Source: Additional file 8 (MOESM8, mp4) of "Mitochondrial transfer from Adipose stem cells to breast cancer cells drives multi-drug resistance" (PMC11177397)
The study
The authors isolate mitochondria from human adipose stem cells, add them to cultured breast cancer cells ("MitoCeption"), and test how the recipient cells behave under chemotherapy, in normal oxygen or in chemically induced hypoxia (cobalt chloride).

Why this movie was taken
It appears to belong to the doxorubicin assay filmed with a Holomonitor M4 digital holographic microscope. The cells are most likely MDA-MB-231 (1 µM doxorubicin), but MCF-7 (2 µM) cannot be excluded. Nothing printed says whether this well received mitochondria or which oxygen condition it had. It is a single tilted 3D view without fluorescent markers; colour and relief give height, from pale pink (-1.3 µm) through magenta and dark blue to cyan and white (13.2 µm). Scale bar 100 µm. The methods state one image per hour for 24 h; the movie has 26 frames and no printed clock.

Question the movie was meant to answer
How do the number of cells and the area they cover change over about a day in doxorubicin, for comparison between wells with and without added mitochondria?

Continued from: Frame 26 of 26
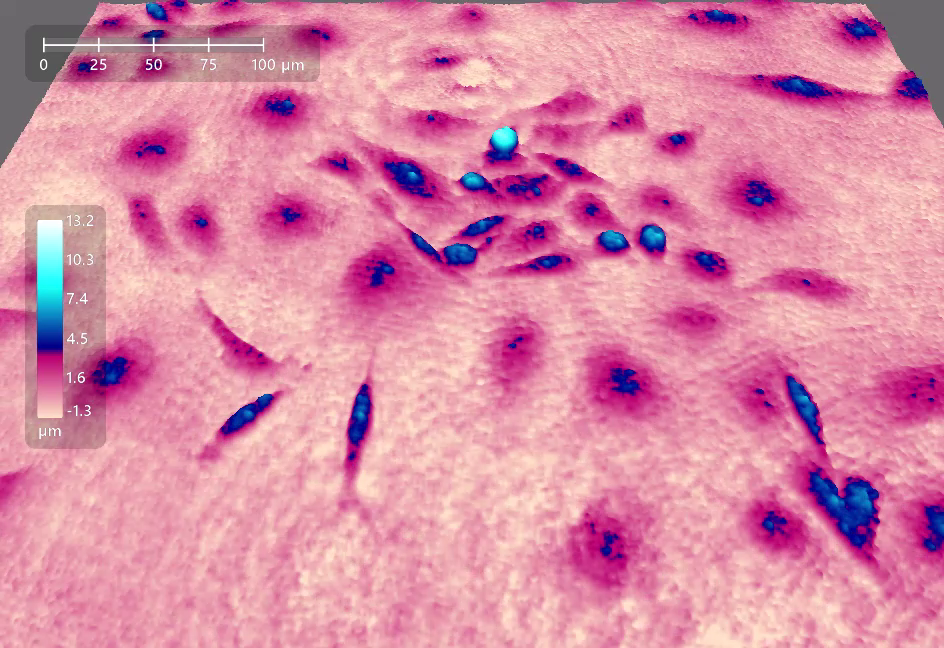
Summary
The breast cancer cells stay attached and mobile by balancing actin-driven protrusion and integrin adhesion against myosin contractility, which needs ATP. Doxorubicin can arrest or kill such cells through DNA breaks and mitochondrial stress. Timing assumes hourly frames. In the first hour cells thicken generally: bodies taller than 6 µm rise from 15 to 23. They then spread: such bodies fall to 10 by 7 hours and 2 by 13 hours, then stay few. A spindle cell meanwhile reverses direction along its own tether. From about 7 to 18 hours, cells repeatedly round and respread, though some, such as the upper cell of the central pair, spread and stay low. Two lobed masses, near 9 and 16 hours, resolve as cortical reshaping and overlap rather than division or blebbing. By 18 hours neighbours in the central crowd align as spindles. Near 21 hours one cell becomes a sphere about 10 µm tall, as it had been in its first hours, but respreads within about an hour. At 25 hours most cells remain attached, with a dome of unknown fate. I saw no widespread loss and no division I could confirm.

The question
This movie answers it partly for one well, and not for the comparison. Cell number is roughly stable: about 51 cells over the first five frames, 51-56 near the middle, 46-48 over the last five. The small late fall is within what edge traffic, field shifts and overlap in the crowd could cause, and there is no doubling or collapse. Covered area rises from about 11% to 14% of the ground, mostly in the first eight or so hours, while the bare-substrate baseline stays within about 0.2 µm; the area per cell therefore grows. Three companion wells, also unlabelled, gain area too and do not end with fewer cells than they began with. Spreading is thus not special to this well, and without treatment labels or an identified untreated control I cannot attribute either trend to doxorubicin or mitochondria.

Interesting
First, rounding is often reversible. One cell stays round at about 9-11 µm for some five hours, spreads for about fourteen, rounds again at frame 22 and has respread by frame 23. I am confident of the reversal, less so of its cause: cortical tension surges fit better than failed mitosis, given the long first rounding. Imaging every few minutes with a chromatin label and a myosin reporter, with and without a ROCK inhibitor, would separate them.

Second, clear divisions seem scarce for about 50 cells over a day, and many cells flatten. This could mean cell-cycle arrest: low-dose doxorubicin gives MDA-MB-231 cells a flattened, senescent form [PMC6429443]. But the flattening comes early and in all four wells, so recovery from plating or handling is at least as likely. My confidence is low. FUCCI reporters, γH2AX staining and untreated wells would test it.

Third, spindle cells move along thin tethers, reverse polarity, and line up in the crowd (frame 19). Retraction fibres or neighbour contact may guide them. The movement is fairly certain, guidance only plausible. Membrane and adhesion labels, tracking, and ablation of tethers would test it.

